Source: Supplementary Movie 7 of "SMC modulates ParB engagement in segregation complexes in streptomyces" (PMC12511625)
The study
The authors work with Streptomyces venezuelae, a filamentous bacterium with many chromosomes per hyphal cell. ParB is a chromosome segregation protein that binds parS sites near the replication origin and forms large complexes on DNA, which recruit the condensin SMC. They compare ParB behaviour in strains with and without SMC.

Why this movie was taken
It is a fluorescence recovery after photobleaching (FRAP) experiment in a young vegetative hypha (5 h culture) of the smc deletion strain KP007; a companion movie shows the control with SMC. ParB-HaloTag, labelled with Janelia Fluor 549, is red, overlaid on brightfield (grey). A rectangle covering a ParB complex near the hyphal tip was bleached with a 540 nm laser on a confocal microscope at 30 °C. Single panel: 3 frames before bleaching, then 19 frames 30 s apart. The printed clock runs from -45 to 540 s. Pixel size at acquisition was 70 nm; the scale bar length is not stated.

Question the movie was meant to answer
What happens to the red fluorescence of the targeted complex after bleaching, and over what time?

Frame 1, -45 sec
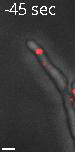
This hypha grows by extending its tip, and its many chromosomes share one cytoplasm rather than being parcelled out by a division at every cycle. On each chromosome, ParB loads at parS sites near the origin. In other bacteria it acts as a CTP-dependent clamp that slides onto neighbouring DNA and bridges it, gathering many molecules into one complex. Work in the related S. coelicolor shows that ParA anchors the leading complex behind the tip, so the origin follows the growing apex. Normally the complex also recruits SMC, which compacts the chromosome, but here SMC is absent.

ParB-HaloTag is concentrated in one compact, intense focus a short way behind the rounded apex, so a ParB complex still assembles and sits near the tip without SMC. The hypha behind it carries only faint signal, too close to compression noise to measure a free ParB pool. Another bright complex lies at the edge of the view, apparently in a neighbouring hypha or branch, and could serve as an unbleached reference.

No bleaching has happened yet. Destroying the fluorescence of the tip complex will test whether its ParB is exchanged: any return of signal should come mainly from unbleached ParB arriving from elsewhere in the hypha, at a rate reflecting how quickly bound molecules are replaced.

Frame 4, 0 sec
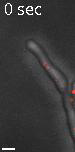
The laser has extinguished the dye on ParB in the tip complex. The complex held its place and brightness through all three pre-bleach frames, then lost its visible signal by 0 s. Such an abrupt loss, timed to the bleach, reflects destroyed fluorophores rather than disassembly: the ParB molecules are probably still clamped on the origin DNA, now dark. The neighbouring complex stays bright, so the bleach was local, and the hypha keeps its outline.

Behind the bleached stretch, a faint ParB patch remains in roughly the place it occupied before, with weak signal further back. Its persistence without the bright focus suggests that at least some of it is real ParB, which my earlier note treated as near noise. It could be a weaker or out-of-focus complex, or ParB spread on DNA or in the cytoplasm, and may supply unbleached molecules. No return at the target is visible yet, so exchange cannot be judged from this time point.

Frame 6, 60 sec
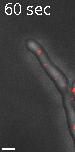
The bleached tip complex is already regaining fluorescent ParB, so its molecules are being replaced while the complex itself persists. A weak signal returns at the target site behind the apex by 30 s and becomes a distinct focus by 60 s, still dimmer than before the bleach. It reappears where the complex sat, which fits fresh ParB loading onto the same origin region better than a second complex moving in, though spontaneous dye recovery could contribute a little.

Free protein generally crosses a few micrometres of bacterial cytoplasm within seconds, so a return over tens of seconds is probably limited by binding and release. In other bacteria, ParB clamps open and leave DNA after CTP hydrolysis, and new dimers load at parS; similar turnover is likely here, and it evidently does not require SMC.

The patch behind the target brightens at 30 s and fades by 60 s, too erratic to identify as the donor. The neighbouring complex stays bright.

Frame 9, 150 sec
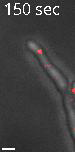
The tip complex keeps exchanging bleached ParB for fluorescent ParB, and its signal climbs at each step from a dim, diffuse spot at 60 s to a compact, intense focus at 150 s. It stays in the same place behind the apex, with no focus seen travelling in, which strengthens the case for replacement within a persisting complex. Probably each dark dimer that leaves the DNA frees room for one drawn from the shared cytoplasm. The recovery is still partial: the bright core covers roughly half its pre-bleach area at 150 s, and the apparent signal rises from about a tenth to about half of the starting level. That suggests about half of the complex's ParB turns over within two and a half minutes without SMC, though display saturation and focus drift prevent a precise fraction, and some dark ParB may still be bound.

The weak patch behind it persists in each frame without steady loss, which supports its being real ParB but not its being the main donor. A more distant spot along the hypha weakens, but unevenly, so focus or imaging bleaching could explain it. The tip does not measurably extend.

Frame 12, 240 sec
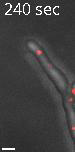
The tip complex now appears to be approaching a steady state, in which fluorescent ParB leaves about as fast as it arrives. Its signal strengthens slightly to 180 s, then stays a strong focus through 240 s with no further rise, ending slightly broader and less intense, a change within frame-to-frame flicker. It levels off well short of the start, at roughly half the apparent pre-bleach signal and in a smaller bright core. Full return is not expected, because the tip complex held most of the visible ParB fluorescence in view and the bleach destroyed it; a slowly exchanging ParB fraction could add to the shortfall. Saturation in the pre-bleach frames probably makes the true deficit larger. The complex keeps its place behind an apex that does not measurably advance, so turnover without SMC does not disperse it.

The weaker ParB spots further back fluctuate: the patch behind the tip complex is clear at 180 and 210 s and fades by 240 s, while two spots that were faint at 150 s are distinct again at 240 s. This argues against lasting dye loss as the cause of the earlier weakening, and favours focus drift or small chromosome movements. The bright edge complex, which I placed in a neighbour, may instead lie in this same hypha, making it a possible donor rather than an independent reference.

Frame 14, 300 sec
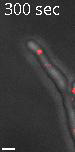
The tip complex holds its partial steady state: from 240 to 300 s ParB stays in a compact, intense focus at the same site behind the apex. It brightens at 300 s, but only back to its 180 s level, so flicker explains this better than renewed recovery. The slight broadening at 240 s has gone, so it was flicker rather than loosening. With the plateau now spanning about 150 s, most of the visible recovery was finished by 150 s, yet the focus remains smaller and dimmer than before the bleach. The missing part could be ParB that exchanges slowly or not at all, or simply the fluorescent ParB that the bleach removed from the hypha's pool; this movie cannot separate them. The DNA-bound assembly evidently keeps its position and compactness without SMC while its molecules are replaced.

The weaker ParB spots further back do not change together. One near the bright edge complex is lost by 270 s and barely returns at 300 s, while a more distant one dims only at 300 s. Because the tip focus stays sharp, a uniform focus shift is a poor explanation; small movements of individual origins in depth, or signal near the detection limit, are likelier. The edge complex stays bright, with no visible depletion to mark it as the donor.

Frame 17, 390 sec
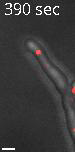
The tip complex remains near steady state, with ParB holding an intense, compact focus from 300 to 390 s. Its signal fluctuates without a steady trend but averages somewhat higher than at 150 to 270 s, about two thirds of the apparent pre-bleach level. The edge complex, which was not bleached, also averages brighter, so part of this gain is probably imaging variation; a slow late arrival of ParB cannot be excluded. The complex still falls short of its starting size after a plateau of about 240 s, longer than the visible recovery itself. That leaves room for a slowly exchanging fraction or for a pool that the bleach made permanently dimmer. The focus sits very slightly to one side of its earlier position. That shift is about the size of one camera pixel, so it could be a small jiggle of the origin on its tether, and the apex does not measurably advance.

The weaker ParB signals behind it still come and go independently. The spot near the edge complex strengthens to 360 s and fades again by 390 s, while the distant one, dim at 300 s, recovers. Their repeated return fits origins moving in depth, or signal near the detection limit, better than progressive loss of ParB or dye. The edge complex stays bright throughout.

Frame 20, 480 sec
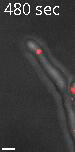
The tip complex remains at steady state: ParB stays concentrated in one intense, compact focus from 390 to 480 s, with no clear trend, at somewhat over half its apparent pre-bleach signal. The plateau has now lasted about 330 s, roughly twice the visible recovery phase, and the assembly shows no sign of dispersing without SMC. Exchange presumably continues, but the swapping of fluorescent dimers cannot be seen. The focus shifts by only about a pixel and partly reverses, which fits a tethered origin jiggling in place, or image jitter, and the apex does not measurably extend.

The weak patch behind the complex, clearly above background earlier, fades until it is no longer distinct at 480 s. Its ParB may have moved out of focus, lost dye to imaging, or passed into the shared pool; its fading came mostly after the tip complex had recovered, so it is not shown to be the donor. The distant spot is distinct at 420 s and nearly lost by 450 s, while the one near the edge complex is clearest at 450 s, so these signals still fluctuate independently. The edge complex persists without clear depletion.

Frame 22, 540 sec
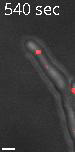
The tip complex ends the recording at steady state, with ParB still held in one intense, compact focus behind the apex at 510 and 540 s and no net gain or loss. The plateau now spans about 390 s, so the answer for this complex is that fluorescence returned from 30 s, reached about half its apparent starting level by 150 s, and then stayed between half and two thirds. The final focus is still smaller than before the bleach. The most economical reading is an origin-bound assembly that lasts for minutes while much of its ParB is replaced, probably by release and reloading from a shared pool. The unrecovered part may be slowly exchanging ParB, or reflect a pool depleted of working dye by the bleach. This shows that exchange can occur without SMC; whether SMC alters its rate or extent needs the control and measured intensities, since display saturation hides the exact fraction.

Weak ParB signal reappears behind the complex by 540 s, at about the place the patch held just after the bleach, so the loss at 480 s was not permanent and a weaker origin complex there may have moved back into focus. The spot near the edge complex fades again. The apex has not measurably advanced.

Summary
ParB loads at parS sites near each chromosome's origin and gathers into a complex on the surrounding DNA; in other bacteria it does so as a CTP-dependent clamp, and CTP hydrolysis promotes its release and reloading (PMC8494293). In this hypha without SMC, ParB formed one intense complex about 1 µm behind the apex, stable from -45 s until the bleach. By 0 s its fluorescence was gone, most simply because the dye was destroyed while dark ParB stayed on the DNA. Fluorescent ParB returned weakly at 30 s, formed a dim focus by 60 s, and rebuilt a compact, intense but smaller focus by 150 s. From then to 540 s the complex stayed near steady state, at roughly half to two thirds of its apparent starting signal, with flicker and pixel-scale shifts. Because the signal returned in place, with no focus seen travelling in, ParB molecules were probably exchanged within a persisting origin complex, drawing on unbleached ParB elsewhere in the shared cytoplasm. Weaker ParB spots fluctuated throughout, and the apex did not measurably extend.

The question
The targeted complex lost its visible fluorescence and then partly recovered it at the same site. Apparent signal was absent at 0 s, just detectable at 30 s, about 11% of the pre-bleach level at 60 s, 24% at 90 s, 40% at 120 s and 52% at 150 s. It then held near 50% to 270 s and near 64% from 300 to 540 s; the edge complex also brightened, so the later step may be imaging variation. Half of the final level was reached at about 100 s. Saturation was greatest before the bleach, so the true recovered fraction is probably lower. The shortfall does not prove immobile ParB, because the bleach removed most of the visible ParB fluorescence in view. In the companion control hypha with SMC, return was slower: about 12% at 150 s and 35 to 45% at the end, still without a firm plateau. The direction fits SMC slowing ParB exchange, but one hypha of each strain cannot establish it.

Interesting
First, ParB is unevenly shared: the tip complex far outshines the spots behind it and does so again after bleaching, though relative to the edge complex it regains less than half its former lead. The leading origin may retain more ParB, perhaps through its tip anchor; in S. coelicolor, ParA holds the first origin about 1.4 µm behind the tip (PMC5157956). Confidence is moderate, since weak spots may be out of focus. Z-stacks with labelled origins, with and without ParA, would test this.

Second, the tip complex recovers without visible depletion of the edge complex, while the weak patch behind it fades, mostly after the recovery is over. A diffuse pool or many small donors may supply the tip, or saturation may hide a loss. Confidence is low, partly because the edge complex may lie in another hypha and is cut by the view. Unsaturated imaging while repeatedly bleaching one complex would test this.

Third, the apex does not measurably advance in nearly ten minutes, while the complex keeps its distance from it. Sporogenic hyphae of this species extend at about 7.6 µm per hour (PMC4852455), which would give about 1.2 µm here and would be obvious. Growth may be paused, perhaps from illumination, mounting or the missing SMC. Lack of visible extension is fairly certain; the cause is not. Longer brightfield imaging of unbleached hyphae in both strains would help.

